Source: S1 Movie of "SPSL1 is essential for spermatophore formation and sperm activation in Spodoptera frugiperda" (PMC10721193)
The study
SPSL1 encodes a trypsin-type serine protease of the male seminal fluid. The authors made loss-of-function mutants with CRISPR/Cas9 and tested what the gene does in male reproduction, both in the male and in the female after mating. Moths make two kinds of sperm: eupyrene (with nuclei, leaving the testis in bundles) and apyrene (without nuclei). During mating both are delivered to the female in a spermatophore, a structure formed in her copulatory bursa.

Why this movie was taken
It is the wild-type control. Apyrene sperm were collected from spermatophores of wild-type females 1 h after copulation with wild-type males and filmed on a Nikon Ti-E microscope. A companion movie shows the same preparation after mating with SPSL1-mutant males. Single greyscale panel that looks like transmitted light; no fluorescent marker is stated for the movie. No structures are labelled in the frames. No clock is printed and the frame interval is not given. Scale bar 50 µm.

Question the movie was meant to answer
How do the contents of the spermatophore, in particular the apyrene sperm, behave at this time, and is there any movement?

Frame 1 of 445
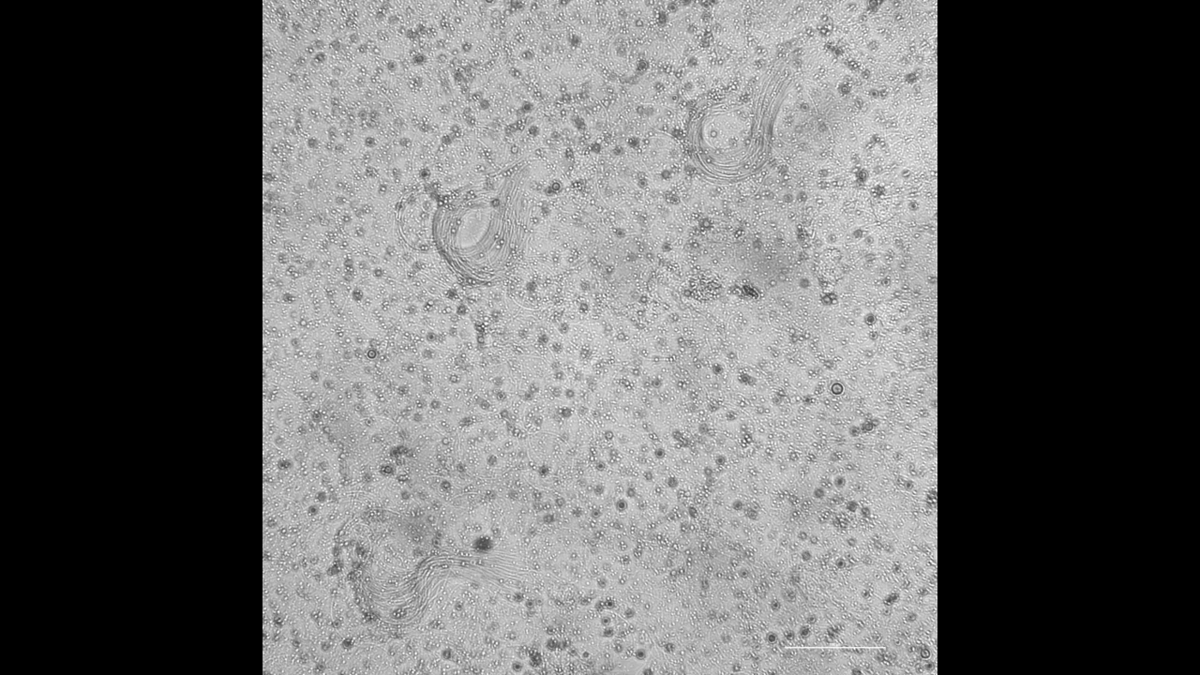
The contents of a wild-type spermatophore, 1 h after mating, are a dense suspension of sperm and male seminal secretion. Thin single filaments run faintly between the granules and are probably free apyrene sperm, which have no nucleus and consist mostly of flagellum. The countless round granules, mostly a few micrometres across, are probably secretion from the male glands. Three thicker strands are made of many parallel filaments curled into hooks or loops roughly 40–50 µm across. They are most likely eupyrene bundles still held together or only partly loosened, although aligned groups of apyrene sperm would look similar without a nuclear stain.

In other moths, apyrene sperm leave the testis already separated but barely motile, and male serine proteases delivered at mating activate them. Their beating is thought to stir the contents and help eupyrene bundles separate before sperm move to the spermatheca. SPSL1 is a candidate for this kind of protease, so this control should show what activation looks like when it is present.

At this moment the filaments in the strands lie in smooth, ordered curves, and some fan apart at the ends. That shape could be a beating wave caught mid-cycle or a bundle at rest; one frame cannot establish motility.

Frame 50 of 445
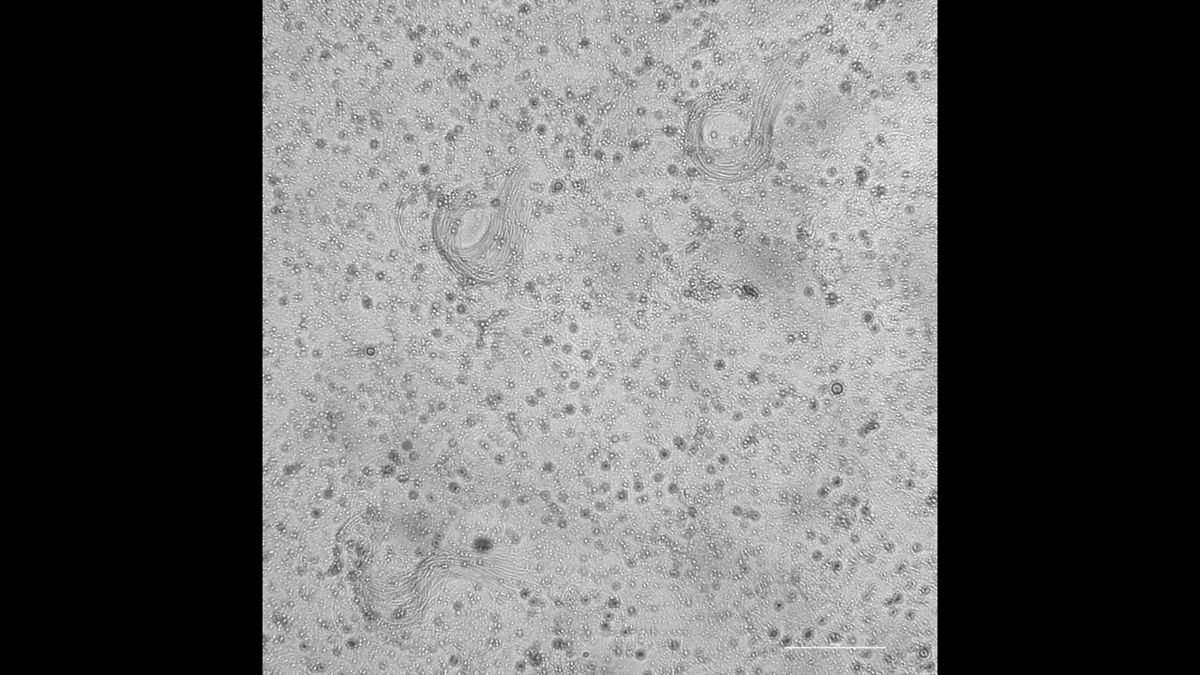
The spermatophore fluid is creeping across the field, while the filament bundles stay at rest. The two looped bundles and the S-shaped one keep the same curves, position and fanned ends, so those shapes now look like resting bundles rather than waves caught mid-beat. No filaments visibly peel away.

Most secretory granules shift by about 2 µm, a few by up to 10 µm. Of those that move more than 1 µm, about 86% share a heading: from the side holding the left-hand loop and S-shaped bundle, across the central suspension, the way the S-shaped bundle's fan points. Because the bundles and the clumps beside them do not move, this is flow of the contents past fixed objects, not drift of the whole sample. Such a shared heading is the mark of a current, which could come from the preparation itself. The granules also differ in distance and direction, so something else, either Brownian jostling or beating apyrene sperm, acts on them one by one. Faint arcs between the granules could be flagella, but no single sperm can be followed through a beat. Apyrene motility is plausible, not demonstrated.

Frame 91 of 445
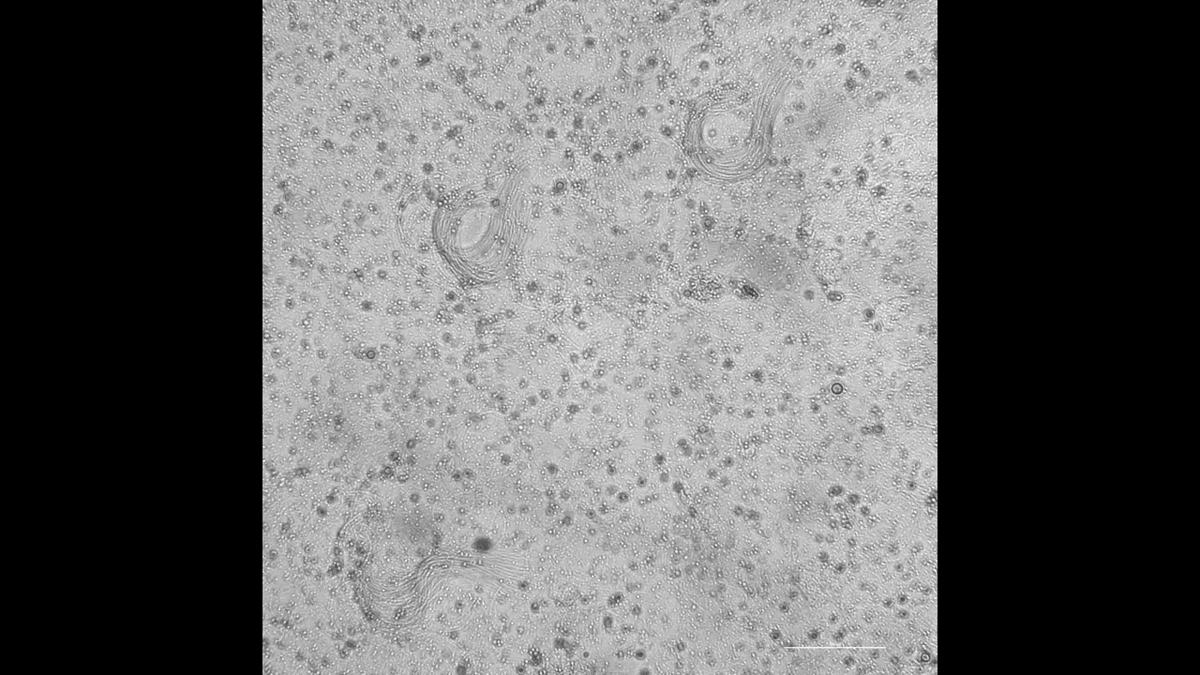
The shared creep of the spermatophore fluid continues past the resting sperm bundles. Nearly nine in ten of the mobile secretory granules again head the way the S-shaped bundle's fan points, with a typical shift of about 2 µm; only a handful move more than 2 µm the other way. Within this current, neighbouring granules in the central suspension still part company: one creeps about 3 µm toward the S-shaped bundle, while the one beside it shifts 1–2 µm the opposite way.

The fluid is therefore doing two things at once, flowing as a whole and letting individual granules wander. The flow needs no sperm, since weak currents in the preparation would do. The wandering could come from free apyrene flagella nudging granules, or from Brownian jostling and depth differences within the flow.

Both loops and the S-shaped strand hold their curves and fanned ends, as does the large dark body beside the S-shaped strand. They may be stuck to the glass, so their stillness does not mean that all the sperm are inactive. No bundle loosens visibly, and no single flagellum can be followed through a beat; motility is still inferred.

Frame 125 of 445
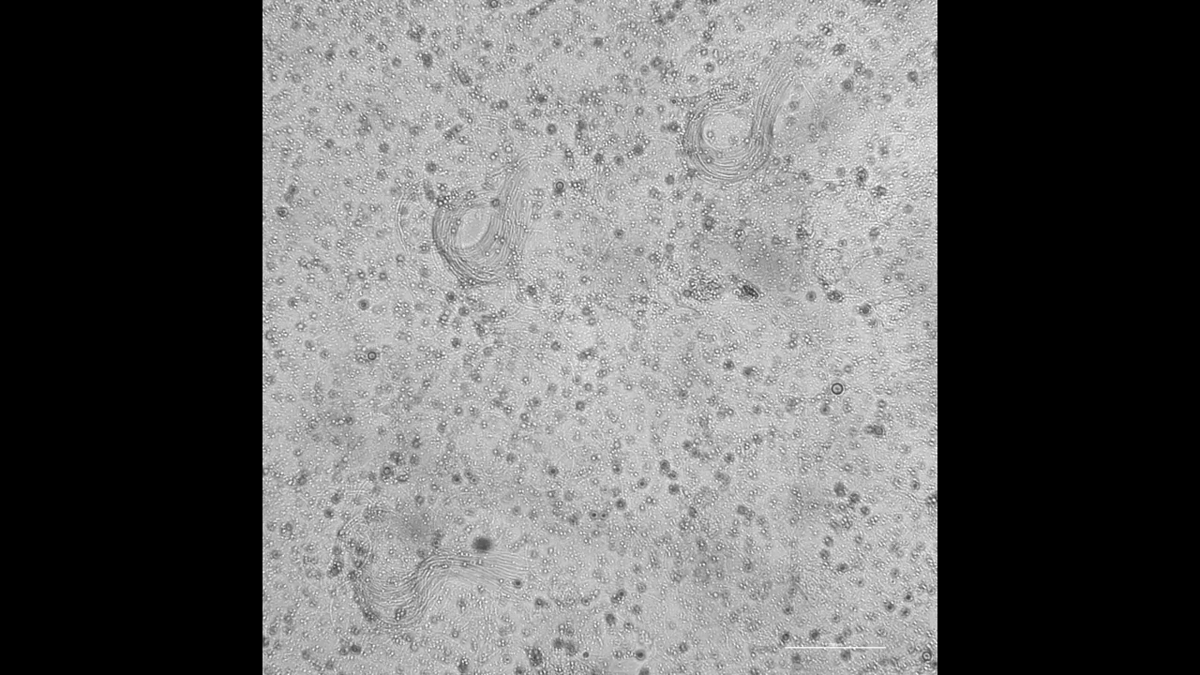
The suspension keeps flowing as a whole, not in separate local patches. About 84% of the mobile secretory granules share the earlier heading, and granules more than 100 µm apart agree in direction nearly as well as close neighbours. In the central part several creep about 3–4 µm, and one that can be followed throughout moves by small steps without returning. Brownian jitter alone would not carry so many granules the same way. A few go against the stream, such as one beside the fanned end of the S-shaped bundle that moves 2–3 µm back toward it, and about a quarter shift less than 1 µm, some perhaps stuck to the glass.

Flow this wide and uniform is what convection, evaporation or settling under a coverslip would give. Unsynchronised apyrene sperm would more likely produce patches with different headings, though they may cause the individual departures. Faint, thin curved filaments lie among the granules and are probably free apyrene sperm, yet none can be followed through a bending cycle.

The bundles keep their curvature and fanned ends, with no visible loosening. The flow is too weak to deform them, or they are stuck to the glass.

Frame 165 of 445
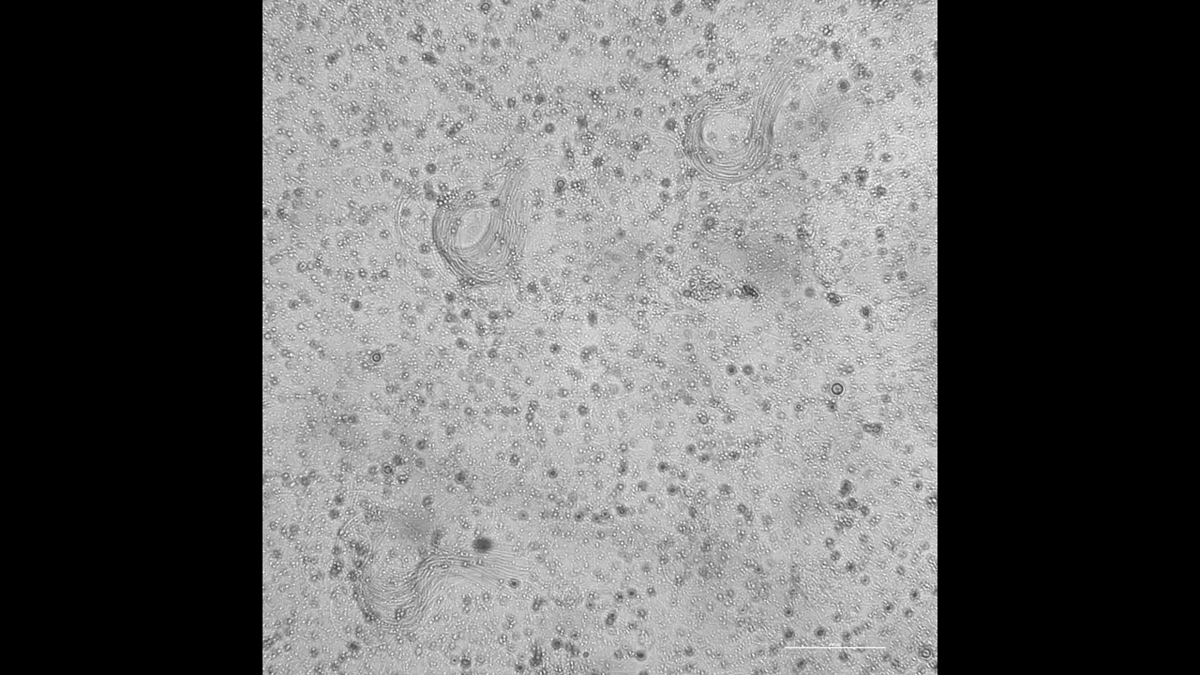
The current through the spermatophore fluid persists, with individual granules departing from it. About 85% of the mobile secretory granules still share one heading. Beside the left-hand loop, a ring-shaped granule goes with the stream, creeping about 2 µm in small steps toward the central suspension. A dark granule roughly 25 µm away ends nearly 4 µm the opposite way, but it is one of only six among more than 200 mobile granules to go more than 2 µm against the flow. Other ringed granules hardly move.

Such exceptions show that the current is not the only force on each granule. They do not outweigh it, so they cannot be read as opposed streaming by many flagella. A push from a passing apyrene sperm, a snag on a filament, or a different depth in the flow could each turn a single granule back. Fine curved filaments remain visible between the granules, but no bending cycle can be followed, so active apyrene motility is still an inference.

The three bundles keep their curves and fanned ends, and none visibly releases filaments. The flow has not started visible bundle separation here.

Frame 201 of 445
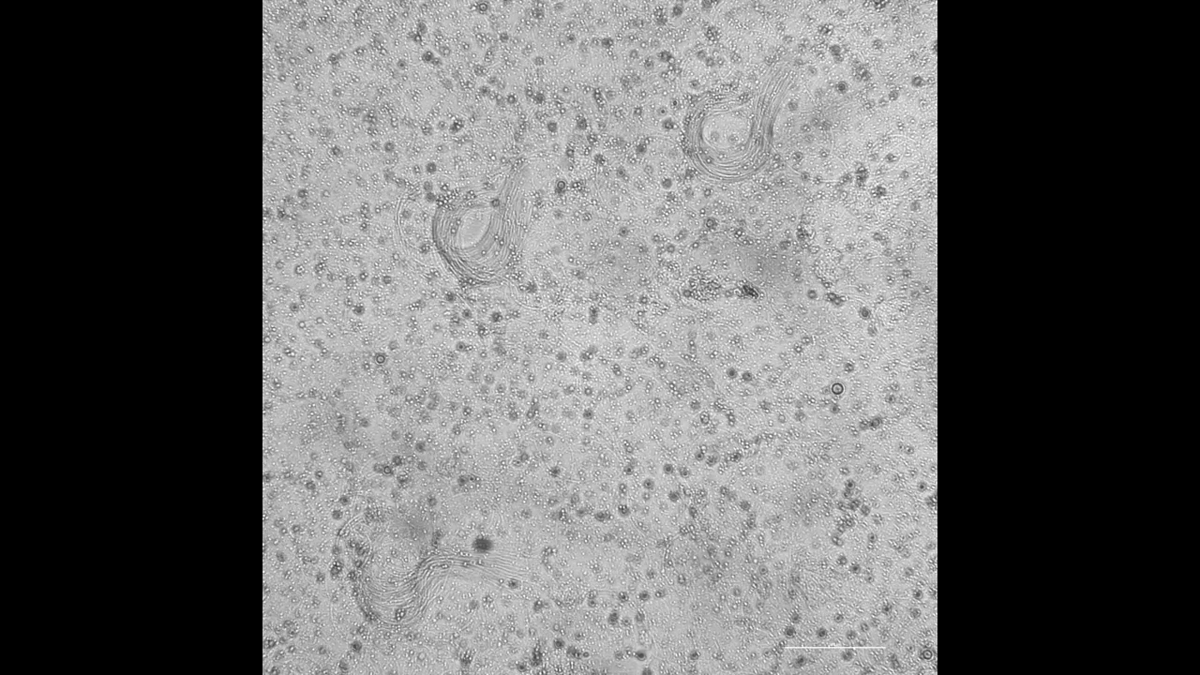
The fluid between the bundles keeps its shared creep, somewhat more slowly: the typical secretory granule shifts about 1.5 µm, and about 86% of the mobile ones still go the same way. The ring-shaped granule below the left-hand loop moves another 2 µm or so toward the central suspension, the way it was already going. Several dark granules in the centre shift about 3 µm roughly the same way, while some ringed granules stay put, perhaps stuck to the glass. Persistence of one heading across the whole field, interval after interval, fits a weak current and does not need beating sperm to drive it.

Beyond the fanned end of the S-shaped bundle, a short curved chain of granules gradually becomes distinct. The granules may have lined up along an unseen filament or simply risen into focus. Faint filaments lie elsewhere between granules, but none can be followed through a beat.

The three bundles neither bend nor release sperm, so any apyrene activity here has not led to visible bundle separation.

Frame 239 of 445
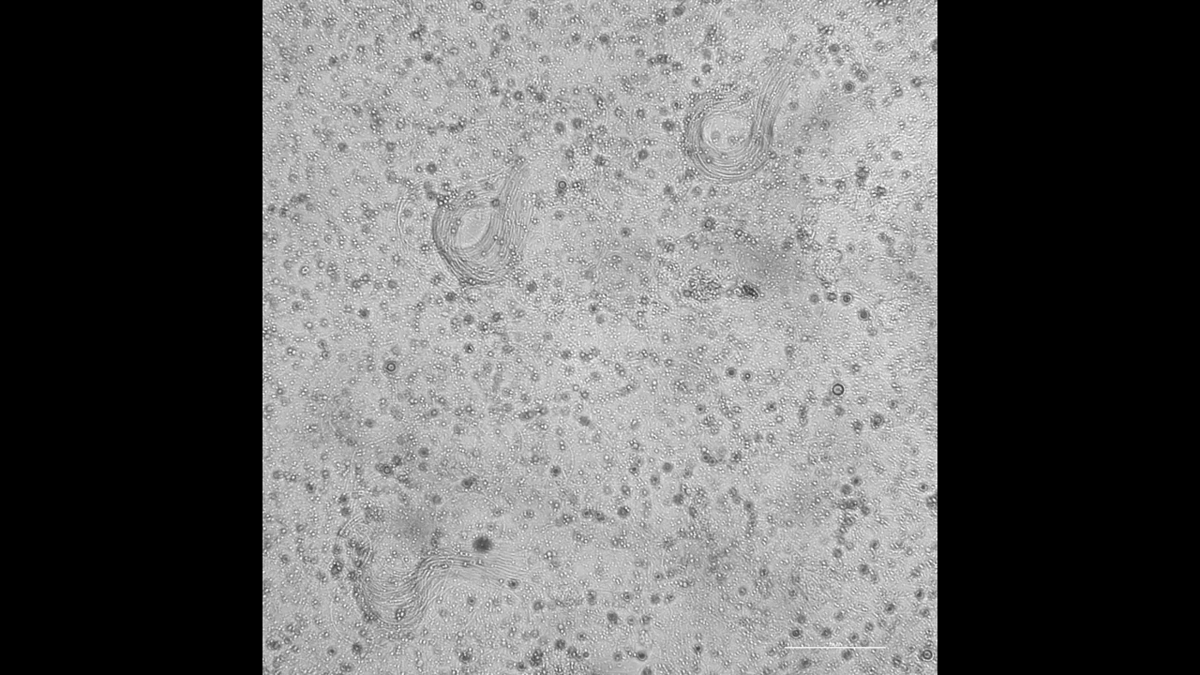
The spermatophore fluid carries on in the same direction at much the same pace, although single granules can be moved farther. The ring-shaped secretory granule below the left-hand loop travels about 6–7 µm deeper into the central suspension, roughly three times its previous shift, in spurts and barely moving at the end. The field as a whole has not speeded up to match: the typical granule shifts under 2 µm, and about 85% of the mobile ones keep the common heading. Several ringed granules and the dark body beside the S-shaped bundle stay fixed, probably on the glass.

The ring-shaped granule also strays sideways from the common heading, so a smooth current alone does not explain its path. It may have come loose from the glass or a filament and joined faster fluid, or it may have been pushed by an apyrene flagellum. Its spurts belong to that granule and do not show a surge in stirring. No flagellum can be followed through a beat, so motility remains unproven.

All three bundles keep their curves and fanned ends. The transport neither bends them nor visibly frees sperm.

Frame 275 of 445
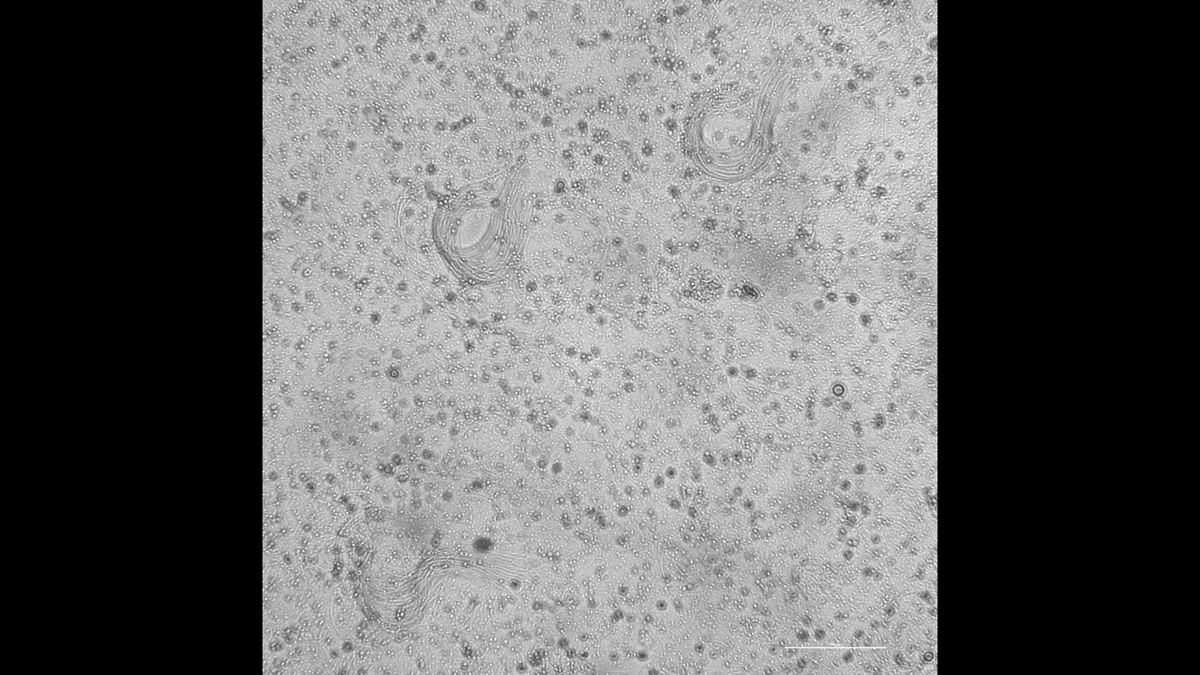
The steady current goes on, with granules starting and stopping individually inside it. Nearly nine in ten mobile secretory granules move the common way, typically about 2 µm. The ring-shaped granule followed earlier moves only about 3 µm, now mostly sideways to the current toward the S-shaped bundle. It creeps slightly at first, takes most of its distance in one spurt midway, then stops. A dark granule about 95 µm away in the central suspension goes against the stream, creeping some 2 µm toward the loops. Near the dark clump below the right-hand loop, two granules shift about 3–4 µm while the one between them stays put, perhaps stuck to the glass.

These departures are real but few: only six of about 245 mobile granules move more than 2 µm against the flow. They fit snagging on filaments, different depths or occasional pushes from apyrene flagella, and they leave the shared current as the main motion. No flagellar beat can be followed, so apyrene motility remains inferred.

The three bundles keep their curves and fanned ends, with no visible release of sperm.

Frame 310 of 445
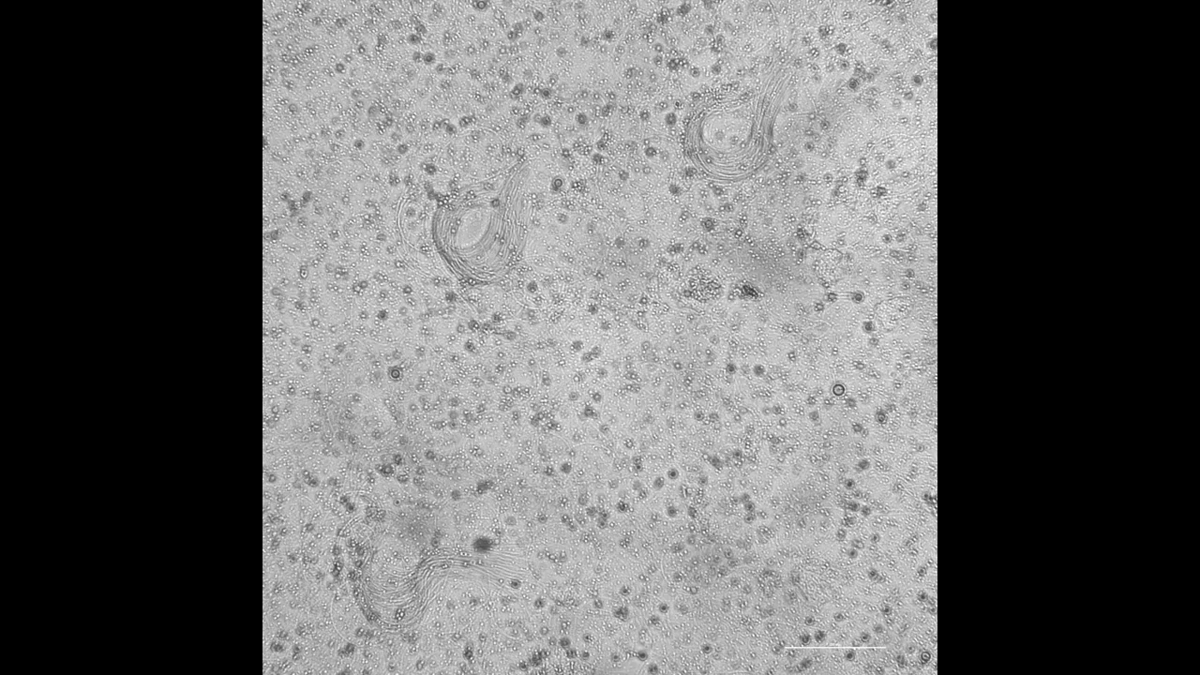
The shared creep of the spermatophore fluid is at its weakest so far, with a typical granule shift of about 1.4 µm, yet it keeps its heading in about 83% of the mobile granules. Individual granules still depart from it. Two neighbouring dark secretory granules, below the clumps beside the right-hand loop, hold their spacing at first, then part midway from about 9 to 13–14 µm. Nearly all of this comes from one granule moving with the stream, while its partner barely moves. A dark granule in the central suspension travels about 4 µm the same way, in small cumulative steps. The ring-shaped granule below the left-hand loop, mobile before, now shifts less than 1 µm.

A granule that stays behind while its neighbour goes with the stream is best explained by sticking or snagging on a filament. Apyrene beating could contribute but is not needed for this. Faint arcs lie among the granules, but no flagellum can be followed through a beat.

The three bundles keep their curves and fanned ends, with no visible separation.

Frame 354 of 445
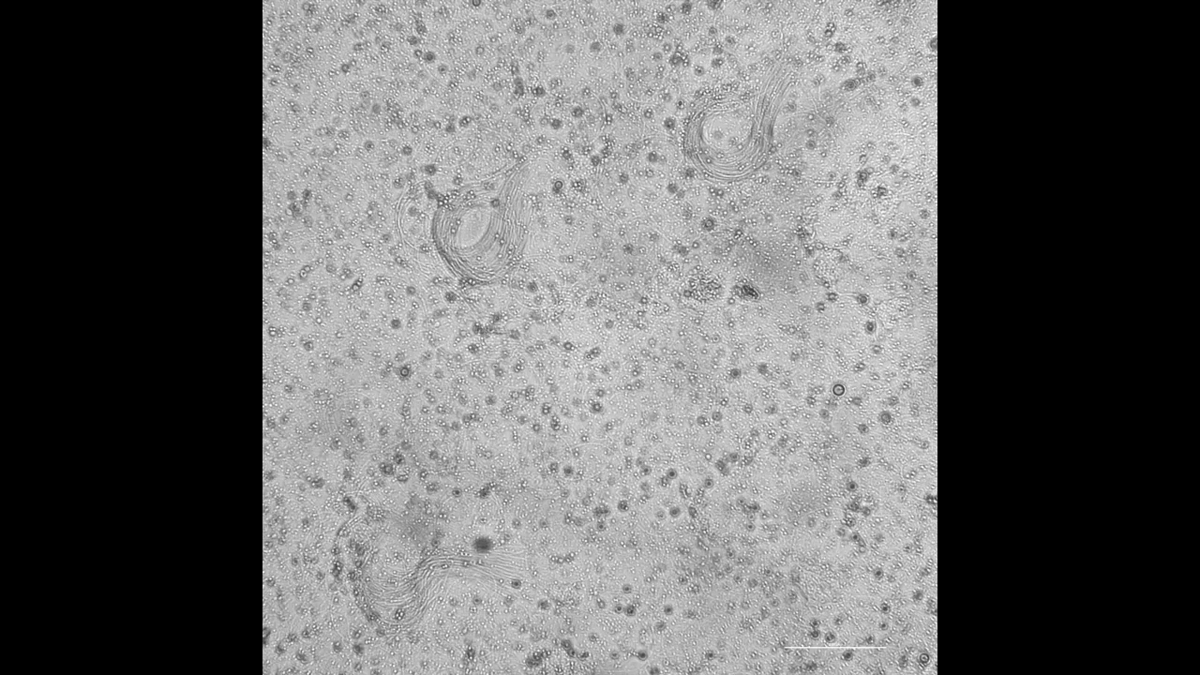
The spermatophore fluid keeps the heading it has had from the start, in about 86% of the mobile granules, and picks up again after the slow interval, with typical shifts of about 2 µm. A dark secretory granule below the left-hand loop travels about 8 µm toward the central suspension, among the largest shifts in the field. The ring-shaped granule, nearly stationary in the last interval, moves again, about 4–5 µm. It is quickest at the start and has almost stopped by the end. Farther across, two granules beyond the clumps shift about 2–3 µm broadly the same way, while several ringed granules stay fixed, probably on the glass.

The common direction points to a weak current. The staggered starts and stops suggest that drag, snagging or local pushes modulate it for each granule. Beating apyrene flagella could supply those pushes, but no beat can be followed, so motility is still inferred.

All three bundles keep their curves and fanned ends, with no visible release of sperm.

